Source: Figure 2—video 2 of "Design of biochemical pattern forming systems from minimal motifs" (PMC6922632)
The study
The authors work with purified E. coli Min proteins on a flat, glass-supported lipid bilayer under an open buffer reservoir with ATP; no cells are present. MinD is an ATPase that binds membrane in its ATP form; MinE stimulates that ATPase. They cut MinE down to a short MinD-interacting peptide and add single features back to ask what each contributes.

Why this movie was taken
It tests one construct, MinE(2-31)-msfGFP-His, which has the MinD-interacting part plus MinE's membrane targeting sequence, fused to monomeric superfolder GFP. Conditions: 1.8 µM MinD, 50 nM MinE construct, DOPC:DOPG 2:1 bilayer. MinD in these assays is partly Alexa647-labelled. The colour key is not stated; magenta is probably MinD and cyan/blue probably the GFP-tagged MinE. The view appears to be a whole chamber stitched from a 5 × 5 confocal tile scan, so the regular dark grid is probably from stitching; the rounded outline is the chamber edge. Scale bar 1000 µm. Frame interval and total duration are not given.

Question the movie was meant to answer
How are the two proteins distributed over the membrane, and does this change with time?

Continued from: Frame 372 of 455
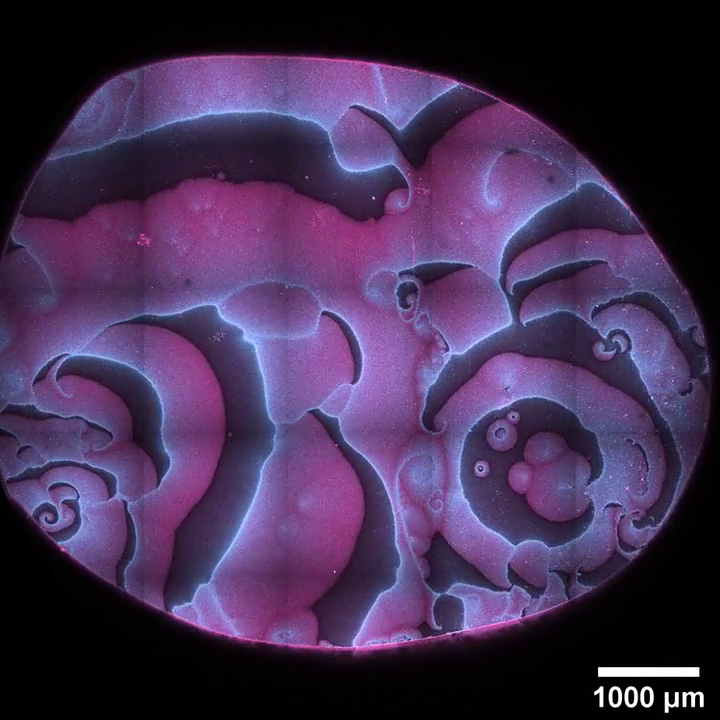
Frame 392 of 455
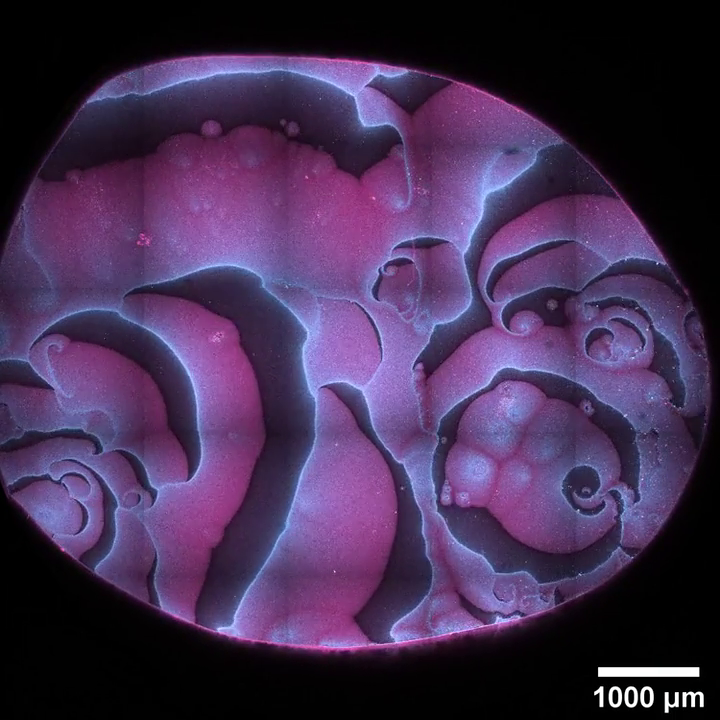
MinD and the peptide now extend the steady travelling pulse to the central wave train. Each central rebinding edge advances about 0.4 mm and the release fronts keep pace, so the bare belt between domains barely changes width. Small specks on this membrane grow brief MinD-rich discs just before the edge swallows them, so some defects do seed rebinding. In the upper chamber, discs fuse into the scalloped edge and carry it ahead faster than release, narrowing the belt there.

In the second target's core hole, the discs merge into one domain. The three that opened early close their internal gaps by mid-interval, leaving MinE-rich centres; early release was therefore possible but not sustained, which largely restores the age-dependent rule. Late, where this domain joins the older layer, release curls inward and opens a hole of about 0.4 mm around a small spiral; peptide-rich older layer probably supplied it. Release pushes outward around the core while the second target's older outer gap heals along one side.

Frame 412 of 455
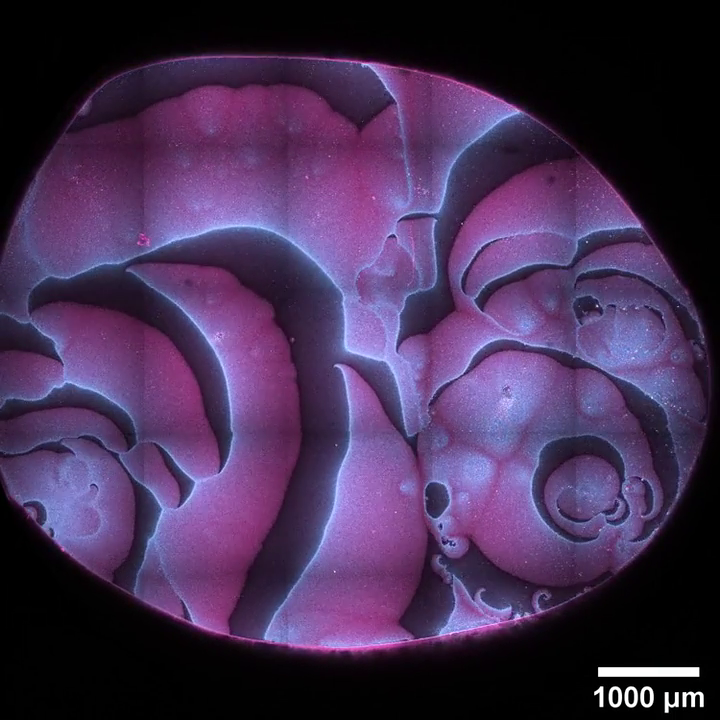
The MinD–peptide layer repeats one cycle in several places: gaps heal, the refilled layer becomes richer in probable MinE, and release begins again. In the lower-left spirals and those beside the second target, the inner gaps fill by mid-interval, then ragged new holes open late inside the MinE-rich domains. The second target's core does likewise: its spiral hole widens to about 0.9 mm around a recovering disc. A separate hole opens on the core's flank facing the central domain, within a cluster of small discs seeded only about 15 frames earlier, and grows to about 0.3 mm while still empty. The three larger early discs beside it are older and MinE-rich yet stay closed, so time since refilling doesn't set release alone; peptide left by the layer just cleared there could shorten the wait.

Between the central domain and the core, release removes most of the mature strip; the two rebinding edges then meet and fuse, leaving only a tongue of older layer. Beyond the core, release breaks up another mature remnant near the chamber wall as rebound protein curls into small hooks. The central train keeps its nearly steady belt, but in the upper chamber release has run out of older layer at the far wall, so rebinding narrows the belt there.

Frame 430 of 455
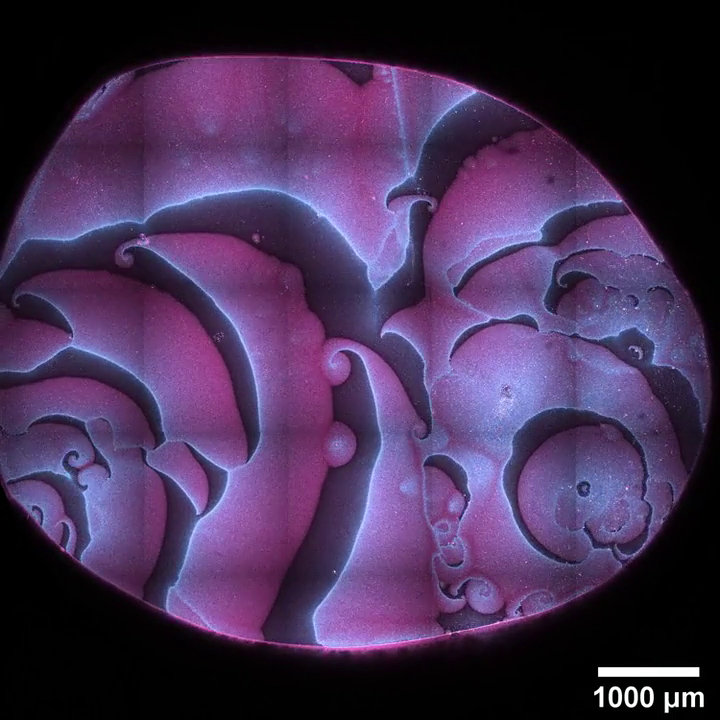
MinD and the peptide now generate new spirals mainly where release cuts the layer and leaves free ends. The wedge beside the second target shows this best: after release separates it from the upper layer, MinD rebinds around its tip into membrane just cleared, while release keeps eroding its outer flank. The tip therefore winds into a hook, which later fuses with the central rebinding edge. The central domain's far tip curls late beside the aggregate.

In the same bare belt a speck seeds a disc that grows to about 0.35 mm before merging with that edge, again showing that defects can start rebinding. The upper layer's cut tongue shrinks to a MinE-rich point and leaves a fading haze, probably peptide outlasting its MinD.

In the second target's core, inner gaps heal as the domain grows to about 1.3 mm, then a small release ring opens in its middle. The nearby empty hole refills mainly from one flank, helped by small discs seeded inside it. The lower-left MinE-rich domain and the one beside the second target break open further, the former around new spirals, while MinD reaches most of the upper wall.

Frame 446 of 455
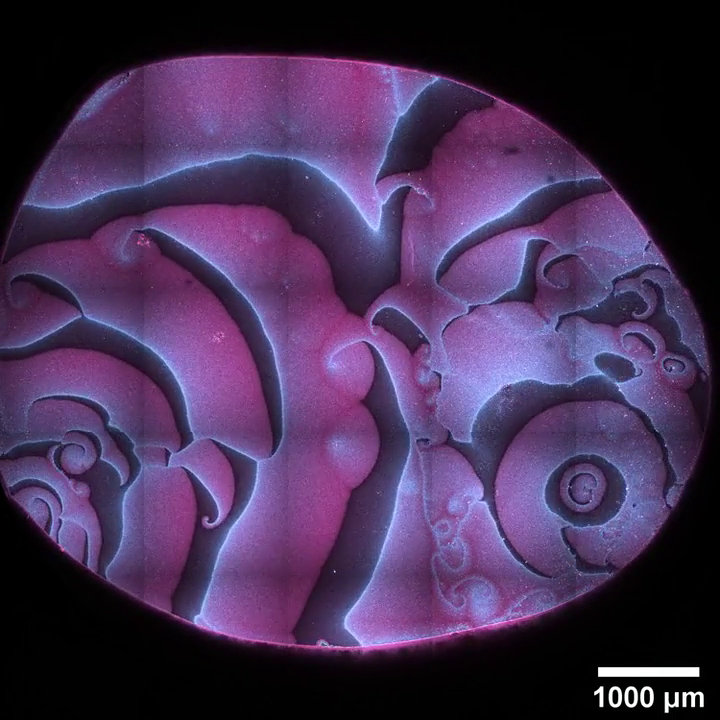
The MinD–peptide layer starts another cycle in the second target's core: the small release ring grows to about 0.8 mm, and the protein recovering inside it winds into a spiral. This again places renewed release in older, peptide-rich membrane. Next to it, the most MinE-rich layer is eroded from several sides. Late, small holes open inside it and merge into one about 0.4 mm long, so release again advances by nucleation as well as by fronts. The MinE-rich domain toward the chamber wall breaks into crescents and small rings. Beyond the core, young layer does the opposite, healing its gaps to MinE-rich outlines.

The central fronts keep their pace, about 0.3 mm each. The rebinding edge absorbs discs seeded at a speck, the larger disc and the wedge's hook, then meets the neighbouring layer and closes the corridor. MinD also refills around the aggregate, where the gap's free end barely moves. The aggregate may be pinning it, although spiral tips move little anyway.

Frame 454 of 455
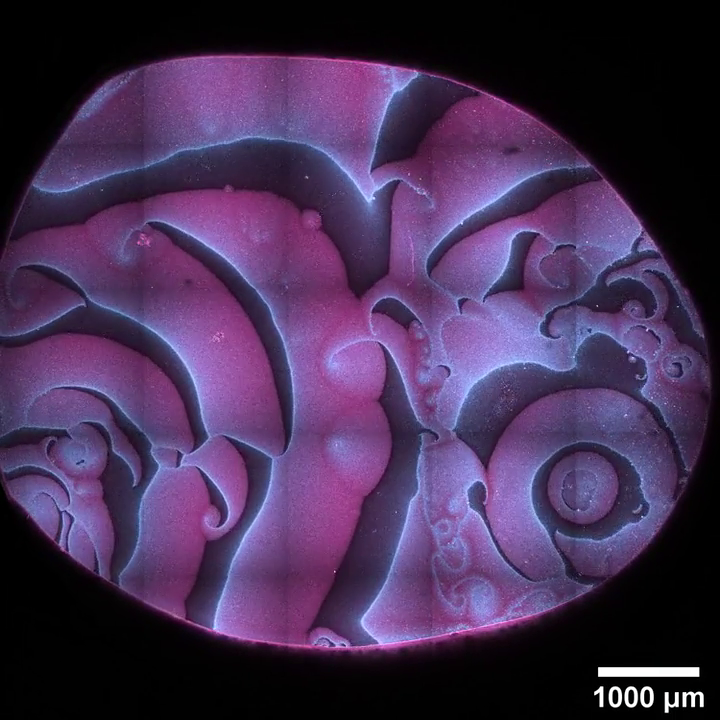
The MinD–peptide layer is still cycling near the end of the movie, without settling into uniformity or one wavelength. Release and rebinding fronts in the central and upper waves each advance roughly 0.15 mm, keeping the bare belts at similar widths. Rebinding is still partly seeded: two specks in the upper belt grow MinD-rich discs, one about 0.2 mm wide, and the advancing edge begins absorbing them.

The most MinE-rich layer keeps shrinking as its hole breaks through into the release zone around the second target's core. Inside the core, the release ring widens to about 1 mm, while the enclosed spiral's gap heals early to a faint outline. A hole of about 0.2 mm opens beside the core, where older layer meets its edge.

An anchored, dimerisation-deficient peptide can therefore sustain these waves, probably through slow peptide build-up and delayed rebinding. Whether the membrane targeting sequence is essential requires the construct without it.

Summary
MinD-ATP binds the bilayer cooperatively. The MinE peptide docks on MinD, stimulates hydrolysis and releases it, and MinD reloads in the buffer and rebinds. Times are frame numbers, since no interval is given; frames come in near-identical pairs, so there are about 228 distinct time points. MinD and peptide begin almost uniformly mixed (frame 1). Around frame 56–58, after probable MinE has gained on MinD, release opens small discs at specks. By frame 116 these have spread, and MinD rebinds inside them, leading the recovery at MinD-rich edges while probable MinE is stronger further back and at release fronts. Release also advances by bursts of new holes (96–112, 128–160). Targets and spirals form where recovering edges close or break. By frame 200 nearly all of the first layer has been released. Mature, MinE-rich layer then tends to break open again, while young layer heals its gaps. Smooth release fronts keep roughly the same pace, about 21 µm per frame early and around 372, whereas rebinding speeds up from about 15 to match it. From about frame 372 the central and upper regions therefore carry broad pulses with nearly steady bare belts, alongside smaller spirals. Cycling continues at frame 454. Slow peptide build-up and delayed rebinding probably set the rhythm.

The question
The movie clearly shows that both proteins' distribution changes, from near-uniform (frame 1) to discs (58), then targets and spirals (116–162), then broad travelling bands mixed with spirals (392, 454). Within a wave at frame 392, probable MinD reaches its plateau within about 0.1 mm of the rebinding edge, while probable MinE rises about twofold across the half-millimetre band and peaks at the release edge. In the protein-poor belt behind, both signals fade, MinE relatively more, and are lowest just ahead of the next rebinding edge. No final steady pattern is reached. The answer is partial in three respects: protein identities rest on an unstated colour key, real speeds and periods cannot be calculated, and the targeting sequence's necessity needs a matched construct without it. MinE's own dimerisation domain is evidently not required.

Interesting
1. Bare membrane often recovers by seeding discs ahead of the rebinding edge, some at specks (frames 162, 304, 392, 454). MinD rebinding may have a nucleation threshold. Seeding is clear; its cause is not. Vary MinD concentration, or pattern defects, and count discs.

2. Young layer resists release and heals its gaps, whereas MinE-rich layer tends to reopen (frames 242–282, 412). Slow peptide accumulation could create a refractory period, and the gradual MinE rise behind a MinD plateau fits it. I am moderately confident, because some young discs opened early (372) and a hole opened by 404 in a cluster only about 15 frames old. Calibrate both proteins' densities, then trigger release at set ages, for example with a local pulse of peptide.

3. Bands and bare belts reach hundreds of micrometres to about a millimetre (frames 392, 454), well above the roughly 50 µm typical of full-length MinE in vitro [PMC8175580]. The scale is not fixed by the construct: in the paper's companion movie at 0.6 µM MinD and 75 nM of the same peptide, waves spaced a few hundred micrometres or less coexist with broader ones. The GFP tag isn't needed either, since the MinE(1-31) movie also shows broad bands. Scarce peptide relative to MinD or its long membrane residence could contribute; in full-length MinE, removing the targeting sequence allows shorter waves [PMC5473585]. The scale is clear; the explanation is a guess. Titrate the peptide, weaken the targeting sequence, and measure residence by single-molecule imaging.

